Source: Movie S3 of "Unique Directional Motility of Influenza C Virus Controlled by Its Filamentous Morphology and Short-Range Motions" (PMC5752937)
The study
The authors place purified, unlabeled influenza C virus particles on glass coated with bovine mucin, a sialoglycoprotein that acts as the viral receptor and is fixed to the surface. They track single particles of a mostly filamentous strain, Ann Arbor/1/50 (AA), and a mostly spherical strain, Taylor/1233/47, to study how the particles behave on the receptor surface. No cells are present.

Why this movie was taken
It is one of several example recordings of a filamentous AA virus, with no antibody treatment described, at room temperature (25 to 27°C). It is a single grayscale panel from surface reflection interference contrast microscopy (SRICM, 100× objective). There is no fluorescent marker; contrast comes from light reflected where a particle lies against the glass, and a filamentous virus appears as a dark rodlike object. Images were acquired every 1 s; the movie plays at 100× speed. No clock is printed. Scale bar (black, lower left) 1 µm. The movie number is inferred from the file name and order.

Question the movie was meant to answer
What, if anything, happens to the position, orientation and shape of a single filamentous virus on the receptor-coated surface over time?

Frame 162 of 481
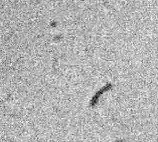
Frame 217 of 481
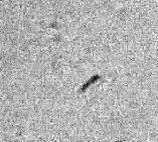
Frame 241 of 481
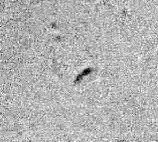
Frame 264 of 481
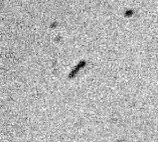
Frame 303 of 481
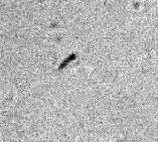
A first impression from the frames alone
The filament abruptly loses about 30% of its visible length while its upper third becomes the darkest part. Seen: between 216 and 217 the rod shortens at its upper end, with a brief bright patch beside the tip. It settles near 0.85 µm and never regains the length. The notes estimate that its summed darkness falls only about 5%. Established: SRICM contrast reports closeness to the glass and optical thickness, not mass. Inference: the end may have folded back over or beside the body. It may instead have peeled upward while the rest settled closer, or broken off while the rest settled closer. The event follows a pause with a faded middle (197-208) and a fast catch-up, so released bending strain may have driven it. A virion that changes its contact geometry in about a second and keeps gliding is not explained by the background.

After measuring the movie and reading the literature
A gliding virus rod probably folds its end
While gliding sideways over a receptor-coated surface, one rod-shaped influenza C virus suddenly lost about a quarter of its visible length and its new end darkened, most likely because the tip bent back on the body, as the authors already report.

What could not be shown comes first. The pictures record contact with the glass, not true length or height, so a fold cannot be proved. There is 1 event in 1 of 4 tracked filaments; 0 of 3 in other movies repeat it, and two more movies were too crowded to score.

What is seen is clear. The rod in Movie S3 is a single influenza C filament gliding sideways over mucin. Between frames 216 and 217 its long axis drops from 36 to 31 px, and by 221 to 28 px. Visible length goes from about 1.3 to 0.96 µm, roughly a quarter, and is not regained. Static dots keep their contrast, so this is not focus. The step sits on a probable video keyframe, which blurs only the exact second.

The lower half is unchanged, the outer 0.4 µm disappears, and the next 11 px darken by 48%. Total darkness falls 8%, not the 27% or so that simple loss would give. No fragment lies nearby, and planted fragments were found in 24 of 24 trials. Plain truncation, overall darkening and uniform compression all fit poorly.

Folding back is the best reading, at about 80%. One test weakened it: a local dark bump or a flat dark plateau at the new end fits as well as, or better than, a mirror-image overlap in most windows. The darkening is therefore local, but its shape does not single out a hairpin; a lifted stub remains possible. The dark end also fades late. Against lifting, the other filaments lose darkness when they lift and then recover.

The proposed cause, released bending strain, is untested. Four of five mid-body fades had no fold after them, and the bright patch is within noise. A milder, reversible shortening in frames 4-11 shows that contact length can vary without such an event.

None of this is new in kind. The authors describe this filament in the same terms: it 'appeared to shorten', likely 'deformed from its straight form into a J shape', and its upper right end 'became slightly thick'. Fig. 3A shows it beside electron micrographs of bent ends. What remains is measurement: the darkness budget, and a dim notch near the new end in 8 of 9 earlier windows. That a weak point set the fold is possible but rests on one case. Membrane fluorescence alongside would separate overlap from lifting or loss.

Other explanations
1. End lifted, or standing as a stub, with the adjoining part pressed closer (about 13%). For: a local dark bump or plateau fits as well or better than the mirror fold; the paper's flapping lifts ends. Against: in 3 of 3 other filaments tracked shortening goes with lost darkness and recovers, whereas here it lasts to the end of the movie.
2. End broke off (about 6%). For: lasting loss, and total darkness down 8%. Against: no fragment on the surface, with a planted-fragment control of 24 of 24; the new end darkens locally, uniform darkening fits badly. A fragment that left the surface within a second would be missed.
3. Focus, display or codec artefact (under 1%). Against: static dots and the lower half unchanged.
4. Released bending strain as trigger: untested. The count speaks against the fade as a specific sign: 4 of 5 fades had no fold. Slowing (7.8 nm/s) then faster movement (22.9 nm/s) precedes it, in a single case.

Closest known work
PMC5752937 (source, opened) is the nearest: same event, same filament, same explanation. What is left as new is only measurement: the darkness budget and the position of the new end near a dim notch.
PMC6516830 (passages opened): filamentous influenza A moves away from its neuraminidase-rich pole; no folding in the passages read.
PMC7966785 (passages opened): influenza C filaments with a matrix layer and a plastic HEF lattice; no dynamic folding in the passages read.
PMC10214370, PMC10343030, PMC9719553 (search results only, not opened): influenza on receptor gradients, virion pleomorphism, microtubules breaking when bent.

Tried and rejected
Bright patch beside the tip: within noise. Fragment left behind: none, with planted control. Focus or scaling: static dots unchanged. Mid-body fade as trigger: 4 of 5 fades not followed by a fold. Mirror pattern as proof of a fold, claimed in my first draft: withdrawn, since local bump and flat plateau rivals fit as well or better in most windows. On top or alongside: width change too small.

